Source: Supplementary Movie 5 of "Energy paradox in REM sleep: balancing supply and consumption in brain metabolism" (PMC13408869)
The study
The authors image the cortex of living, head-fixed mice through the intact skull during natural sleep and waking, following blood volume, astrocytic pyruvate and neuronal ATP alongside brain and muscle recordings.

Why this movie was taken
It is the neuronal ATP recording. The Thy1-ATeam mouse carries a FRET ATP sensor in a subset of neurons (in cortex, mainly layer 5 pyramidal cells). Left map: inverted dYFP (idYFP), directly excited YFP with its sign flipped, a proxy for blood volume because blood absorbs light. Middle map: neuronal ATP signal, fYFP minus scaled dYFP, relative to NREM baseline. Both show the left hemisphere; grey lines are cortical region borders; RSC is retrosplenial cortex. Red appears to mean above baseline and blue below (no colour bar for the maps; unsure). Top right: ATP (%) against idYFP (%) in RSC, red dot probably the current value. Bottom right: ECoG spectrogram, ECoG and EMG with a moving red cursor, state labels and 100 s bar. The heading names the current state. Each signal was acquired at 2 Hz; no clock is printed and playback speed is not known.

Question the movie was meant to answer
How do blood volume and neuronal ATP behave across the cortex in NREM sleep, REM sleep and waking, and how do they relate?

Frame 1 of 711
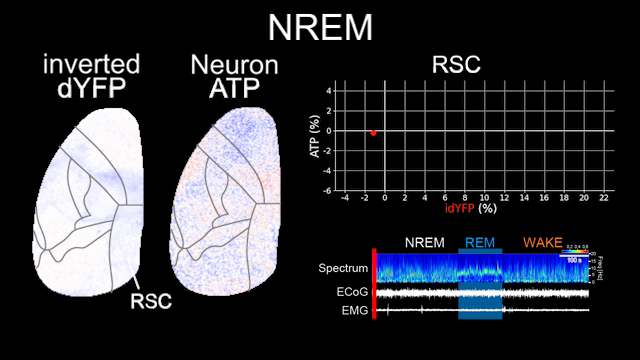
The system is the left dorsal cortex of a sleeping mouse, where pyramidal neurons, mainly in layer 5, spend ATP largely on pumping back the ions that synaptic currents and spikes let through. Mitochondria and glycolysis replace that ATP using oxygen and glucose from the blood, and vessels dilate or constrict under neuronal, glial and neuromodulatory control. The ATeam sensor in these neurons reports the balance between ATP production and use, not either rate alone, while idYFP follows local blood volume. The recording will test whether the two rise and fall together as sleep passes from NREM to REM and then to waking.

The animal is now in NREM, when, from other work, cortical neurons alternate between firing and silence in slow oscillations and neuromodulatory tone is low. The wider NREM stretch fits this, with power concentrated at low frequencies and muscle tone low except for brief twitches. Neuronal ATP in RSC is about 0.2% below baseline and blood volume about 1% below, so supply and demand appear nearly balanced. Blood volume is slightly lower in a medial band in front of RSC. ATP looks slightly low frontally and slightly high in that medial region, but these weak, grainy differences could be noise or ordinary NREM fluctuation.

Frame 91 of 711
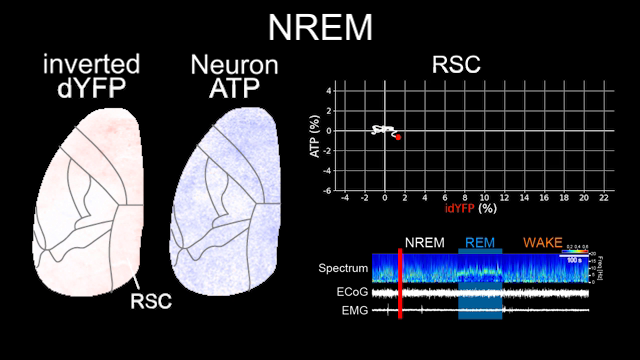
Still in NREM, the cortex lets its vessels swing gently while neuronal ATP barely moves, until the two part at the end. RSC blood volume rises from about −1.2% to +0.8% and falls back to −1.1% within about 20 s, then makes smaller swings on a slow climb to +1.3%. By the recording's scale bar this took roughly 90 s. In other work, slow bursts from the locus coeruleus drive such vasomotion in NREM (PMC12692548), which probably contributes here. RSC ATP stays within about 0.5% of baseline throughout, then falls to about −0.6% in the last 10 s. That drop spans the hemisphere, whereas the added blood is mostly frontal, retrosplenial and posterior.

The late ATP drop suggests that neurons briefly use ATP slightly faster than they make it. Incomplete correction for blood absorption could contribute, although the earlier rise in blood volume brought no such drop. At the first trough in blood volume, caudal motor and posterior cortex lose the most blood and gain about 1% ATP, so locally the two can move in opposite directions. The relatively low rostral frontal ATP persisted, making pure noise less likely than I suggested; a small medial RSC patch also stayed low for much of the interval.

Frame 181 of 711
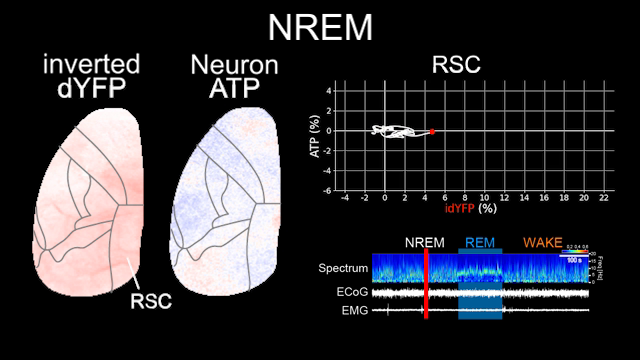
The cortex is still in NREM, and its vessels swing in widening cycles while neuronal ATP stays almost level. RSC blood volume peaks at about +2%, +2.9% and +2.9%, with troughs near zero between the first peaks, and ends on a climb to nearly +5% in the last 10 s. That final rise spans the hemisphere and is strongest over RSC, posterior cortex and the medial cortex in front of RSC. A brief EMG twitch near its start could mark a microarousal, with vessels relaxing as noradrenaline falls afterwards, but one coincidence cannot show that.

The sharpest fall, from +2.9% to about −0.4% in roughly 6 s, comes with a brief RSC ATP rise to about +0.5%; caudal motor cortex, which loses the most blood, gains about 1%. In other NREM recordings, micro-awakenings raise neuronal ATP and then transiently lower blood flow (PMC7477120), so a covert arousal is possible although no twitch marks this one. Otherwise RSC ATP lies between about −0.7% and +0.3%, so the slow filling is not building an ATP surplus. Near-baseline ATP at nearly +5% blood volume argues against a simple absorption artefact. Rostral frontal ATP returns to baseline, while lateral somatosensory and lateral frontal cortex are now slightly low.

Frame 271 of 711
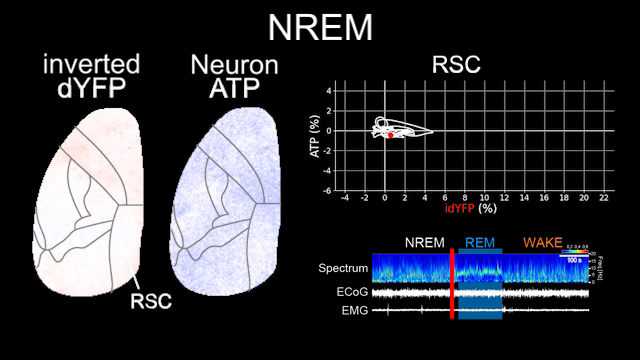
The cortex is still in NREM, and the large filling of its vessels collapses within about 6 s: RSC blood volume drops from nearly +5% to about −0.6%. RSC neuronal ATP rises to about +1.1% as blood leaves, most at the midline edge of RSC, where blood volume falls furthest, then slips to about −0.6%. A second brief rise, to about +1.3%, spans the hemisphere roughly 30 s later, while RSC blood volume dips by only about 1%. This pairing resembles the ATP rise and later dip in blood flow reported at NREM micro-awakenings (PMC7477120). A noradrenaline pulse could produce both, constricting vessels and boosting ATP production, but no clear EMG twitch marks an arousal here. ATP rises of similar size with very different blood changes argue against absorption alone.

Vessels then fill to about +2.5% and empty again within about 12 s with almost no ATP change, so a fall in blood does not always bring an ATP rise. For the last 15 s or so, ATP settles slightly below baseline across most of the hemisphere, about −0.5% in RSC, while blood volume edges up to about +0.5%. This dip is no deeper than earlier NREM lows, so it need not mark a change of state.

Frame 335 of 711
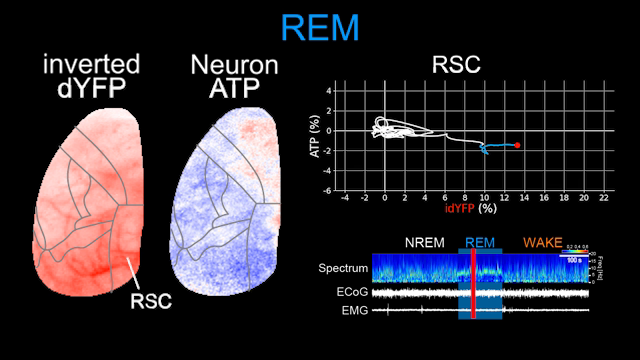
The cortex crosses into REM, with its vessels filling before the state is scored. While still scored NREM, RSC blood volume climbs from about +0.5% to nearly +10% in roughly 25 s, its steepest part taking only a few seconds. ATP begins its clear fall about 10 s after that steep filling starts, once blood volume has passed +6%, and reaches about −1.4% at REM onset. Theta-range ECoG power steps up within several seconds of the filling, so brain activity may already be changing and I cannot tell which comes first. Noradrenaline withdrawal and rising acetylcholine, known around REM from other work, could relax the vessels. Elsewhere, cortical arterioles also widen markedly as mice enter REM (PMC7758068).

In early REM, marked by a theta band, weaker low frequencies and low muscle tone, neuronal ATP falls across most of the hemisphere, to about −2.3% in RSC, then partly recovers to about −1.4%, both near +10% blood volume. Neurons are therefore losing ATP faster than they make it despite ample blood. Blood volume then rises to about +13%, strongest posteriorly, with RSC ATP flat, so absorption alone is an unlikely cause. Medial frontal ATP rises slightly above baseline while lateral and posterior cortex stay low, so the balance now differs by region.

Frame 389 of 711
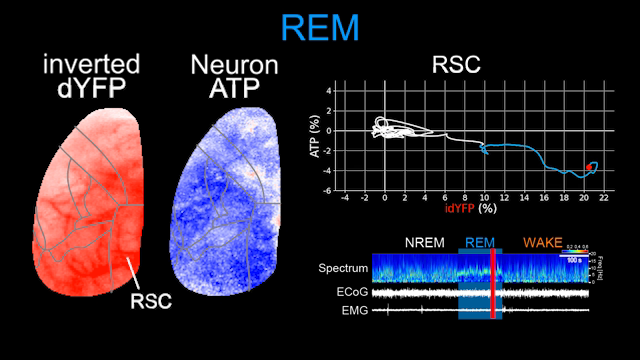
REM neurons run into a deeper ATP deficit even as their vessels keep filling. RSC ATP falls from about −1.4% to −4% in roughly 20 to 25 s, slows to a low near −4.6%, then partly recovers to about −3.1% before slipping to −3.6%. Blood volume meanwhile rises from about 13% to 21%, easing to about 20.5% only at the end. The continuing theta band and quiet muscle fit REM. Whether neurons spend more or make less is not shown. An earlier study of this sensor, which also found low ATP with high blood flow in REM, judged extra firing an unlikely cause because pyramidal cells were reported to fire less, and favoured slower or less efficient ATP production (PMC7477120).

The partial recovery came as blood volume peaked, and the renewed dip as it eased, the opposite of what absorption alone predicts. pH effects on the sensor remain possible. The medial frontal surplus I described first sharpens over caudal motor cortex as blood there briefly dips, then is lost as the deficit spreads forward. That region later returns near baseline while lateral and posterior cortex stay low, suggesting a smaller local imbalance there.

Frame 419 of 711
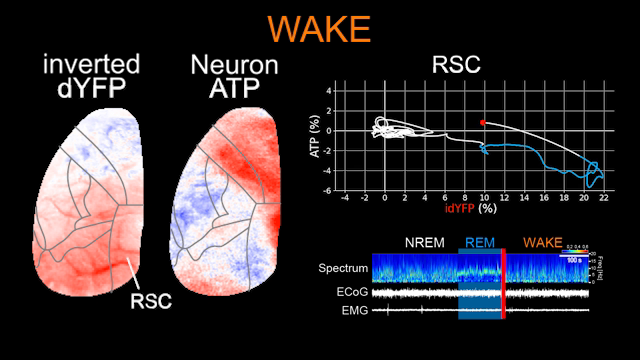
Waking reverses the REM state within about 10 s: the cortex expels blood while its neurons rebuild ATP. In late REM, RSC ATP first sinks to its lowest point, about −5.6%, then partly recovers to about −4.6% as blood volume reaches nearly 22%. ATP starts its main rise while the vessels are still full. Around the scored awakening and its EMG burst, blood volume then drops to about 10%, mostly in the last 7 s, while ATP climbs to about +0.9%.

Awakening probably brings a noradrenaline surge that constricts vessels and stimulates astrocytic glycolysis and neuronal ATP production; the end of whatever limited ATP in REM could also contribute. Other recordings likewise show a prompt ATP rise and a slower fall in blood flow on waking from REM (PMC7477120). Absorption cannot explain it all, since at this same blood volume RSC ATP was −1.3% to −2.3% around REM onset.

The regions recover unevenly. Medial frontal cortex and the midline edge of RSC gain most ATP, and they are also losing blood fastest; frontal blood volume is already near or below baseline. Lateral somatosensory cortex and part of posterior cortex remain ATP-poor, and posterior vessels are still filled.

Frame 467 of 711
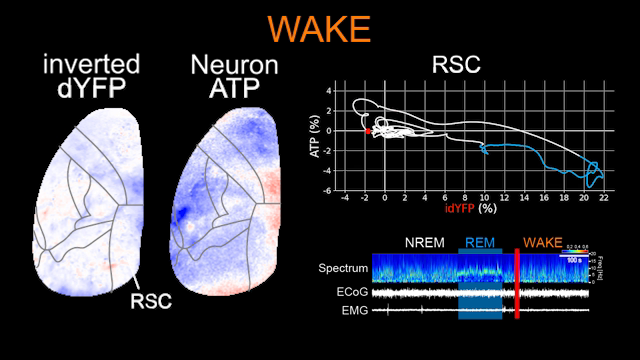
Awake, the cortex overshoots and then gives up its ATP gain, while its vessels stay slightly constricted. RSC blood volume falls from about 10% to near zero in roughly 12 s, then to about −3%, before easing back to −1.7%. RSC ATP first holds near +0.8% as blood drains, then climbs to about +3.1% some 30 s after awakening. The ATP surplus spreads from medial frontal cortex across most of the hemisphere, including the posterior areas that lagged at awakening. It is greatest over motor and medial frontal cortex, where blood volume is lowest.

RSC ATP then falls to zero in two steps, each accompanied or soon followed by a small rise in blood volume, about 1.5% and then 0.5%. An arousal-driven boost to ATP production, perhaps noradrenergic, may be fading in steps, with vessels relaxing as it does; residual absorption could add a little, but the ATP loss is larger than the change in blood. Frontal and lateral somatosensory neurons now sit below baseline, while the midline strip ahead of RSC stays slightly high. Lateral cortex dipped first, from a small patch, suggesting an earlier local imbalance there.

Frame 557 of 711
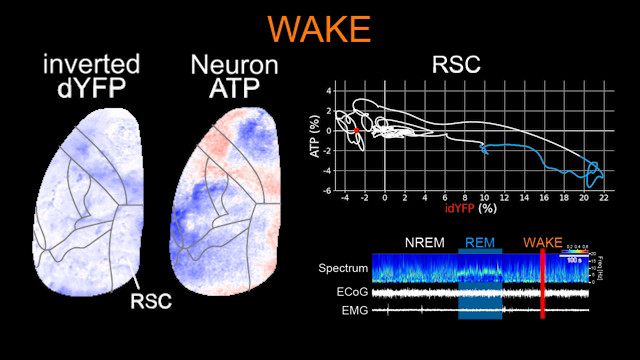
In continuing wakefulness, cortical neurons swing repeatedly between ATP surplus and deficit, and their vessels swing the opposite way. RSC ATP rebounds from zero to about +2% in some 12 s, then rises and falls roughly every 15 s: to +0.8%, +2%, −0.2%, about +1.4%, then −1.3% and −1.9% before recovering to zero. RSC blood volume dips toward −5% at the ATP highs and eases to between −2% and −3.5% at most of the lows, usually turning a few seconds after ATP.

Fluctuating arousal could explain both: noradrenaline can constrict vessels and stimulate ATP production, and in other recordings neuronal ATP rises and blood flow later dips when a quiet mouse becomes active (PMC7477120). EMG shows only one tiny blip, near one rebound, so muscle gives little sign of such arousals. ATP turning first, with swings as large as those in blood volume, makes absorption alone unlikely.

The surplus is strongest in medial cortex ahead of RSC, where blood volume is also lowest, which could reflect stronger local neuromodulation or some residual absorption error. Rostral frontal and lateral somatosensory patches stay mostly ATP-poor, and the deficit spreads over most of the hemisphere near the end before lateral frontal and midline cortex recover first.

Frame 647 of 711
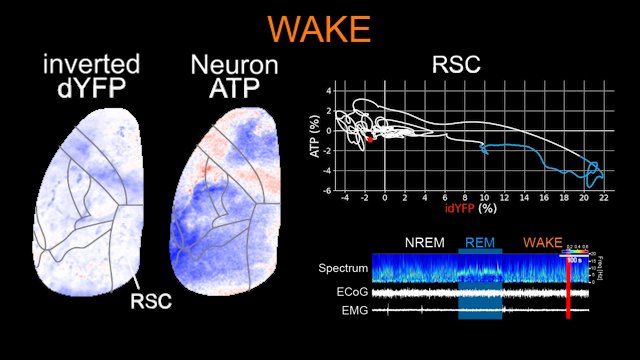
Awake cortex settles into smaller swings, with RSC neurons close to ATP balance for most of a minute before dipping twice, and vessels slowly losing some of their constriction. RSC ATP stays between about −0.3% and +0.9%, then falls to −0.9%, recovers to +0.2% and falls again to about −1%. RSC blood volume eases from about −3.6% to −1.8% and still moves opposite to ATP: it dips to −2.9% just after the ATP high, reaches −0.9% at the first ATP low, dips again with the recovery and ends near −1.5%, still below its NREM baseline. EMG stays quiet, so falling arousal, with weaker noradrenergic drive, could both relax vessels and reduce ATP production, but no state change is scored.

Regional differences persist. Medial cortex ahead of RSC gains ATP, and a stronger surplus briefly spans lateral frontal cortex before both fade over about 30 s; lateral somatosensory neurons stay ATP-poor, and their deficit widens across posterior cortex. The lateral frontal surplus peaks when blood volume there is lowest and shrinks as some blood returns. Such local mirroring fits a shared local drive on vessels and metabolism, but leaves room for some residual absorption error.

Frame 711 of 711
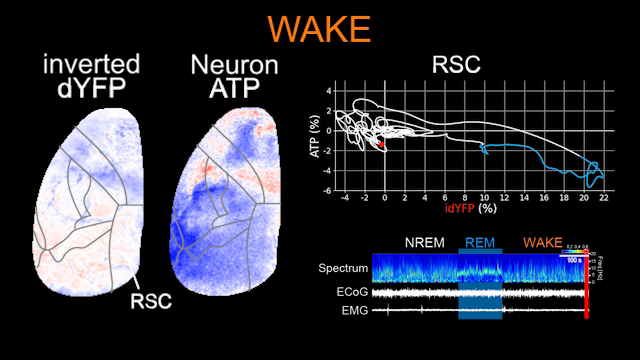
Still scored awake, the cortex lets its vessels drift back toward NREM-baseline filling while most of its neurons stay in ATP deficit, with one brief escape near the end. Over roughly the last 60 s, RSC ATP holds near −1% for some 30 s, sinks to −1.7% and then −2.1% as blood volume reaches baseline, rebounds almost to zero as blood drops to about −2%, and ends near −1.3% with blood back at −0.3%, faintly above baseline posteriorly. The inverse pairing of ATP and blood volume therefore continues. The rebound, strongest at the midline edge of RSC, shows that these neurons can still restore ATP within about 10 s.

Quiet EMG fits waning arousal, with weaker noradrenergic drive probably relaxing vessels and lowering ATP production, and the rebound may be a short rearousal; the animal may be getting drowsy. At similar blood volume in NREM, RSC ATP stayed between about −0.6% and +1.3%, so absorption alone is unlikely, though slow sensor drift is possible.

Lateral frontal neurons briefly regain a surplus, then largely lose it; lateral somatosensory and posterior neurons stay ATP-poor. Waking therefore does not guarantee high ATP: the clear overshoot followed awakening, whereas REM combined the fullest vessels with the deepest RSC deficit.

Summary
Cortical neurons make ATP from blood-borne oxygen and glucose and spend much of it restoring ion gradients; the sensor reports the balance, while blood volume reflects vessel tone. By the scale bar, NREM lasted about 290 s. RSC ATP stayed mostly within 1% of baseline as blood volume swung to nearly +5%, with brief ATP rises, to +0.5% to +1.3%, during some falls in blood. In the last 25 s, vessels filled to nearly +10% and ATP began falling in the second half of that rise. During REM, about 290 to 435 s, blood volume reached nearly +22% while ATP sank to −5.6%; production may have slowed or use risen, and the movie cannot say which. At awakening, vessels emptied within about 25 s and ATP overshot to +3.1% about 30 s later, probably through noradrenergic vasoconstriction and stimulated ATP production. In later waking, to about 720 s, vessels stayed constricted, then returned toward baseline. ATP swung between surplus and deficit, each rise matched by a dip in blood volume, ending near −1.3% in RSC, with a wider deficit across lateral and posterior cortex.

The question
The movie answers partly. It shows clearly that in this recording REM combined the fullest vessels with the deepest RSC ATP deficit (frames 389 to 419), and awakening reversed both (419 to 467). NREM kept ATP nearly level despite vasomotion (1 to 271); waking brought low blood volume but variable ATP (467 to 711). The relation is inverse across the large state changes and again within waking, where RSC ATP and blood volume mirror each other over seconds (r about −0.7, ATP leading by about 2 s). It is not fixed: NREM vasomotion of several percent moved ATP little, and at +10% blood volume RSC ATP was about −1% to −2% entering REM but +0.8% after awakening. That changing ratio argues against absorption alone. Low ATP with high blood flow in REM agrees with earlier recordings (PMC7477120). One REM episode cannot establish generality, and blood volume does not measure oxygen delivery or ATP turnover.

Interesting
First, vessels filled before scored REM, with ATP falling in the second half of the rise (271 to 335). Theta-range power stepped up within several seconds of the filling, so vessels may follow an early change in brain activity rather than prepare for it. Blood leading ATP is clear here; blood against ECoG is not resolved. Imaging noradrenaline and acetylcholine across many transitions, then holding locus coeruleus activity up optogenetically, would test it.

Second, medial frontal neurons often stayed closer to ATP baseline in REM, apart from the deepest dip, while lateral somatosensory and posterior neurons ran low, and a similar division persisted in waking (389, 557, 711). Regional activity or metabolic capacity may differ. The waking ATP map is partly a mirror of the blood map, so uneven absorption correction, pH or drift could contribute. I am moderately confident in the pattern, less so in its cause. An ATP-insensitive control sensor, pH imaging and regional spike recordings would help.

Third, waking RSC ATP swung from about +2% to −2% with opposite, slightly later swings in blood volume and almost no EMG activity (467 to 557). Covert arousals might raise ATP production and constrict vessels together. The coupling is clear, its cause a guess; pupil tracking, noradrenaline and calcium imaging, and adrenergic blockade could test it.

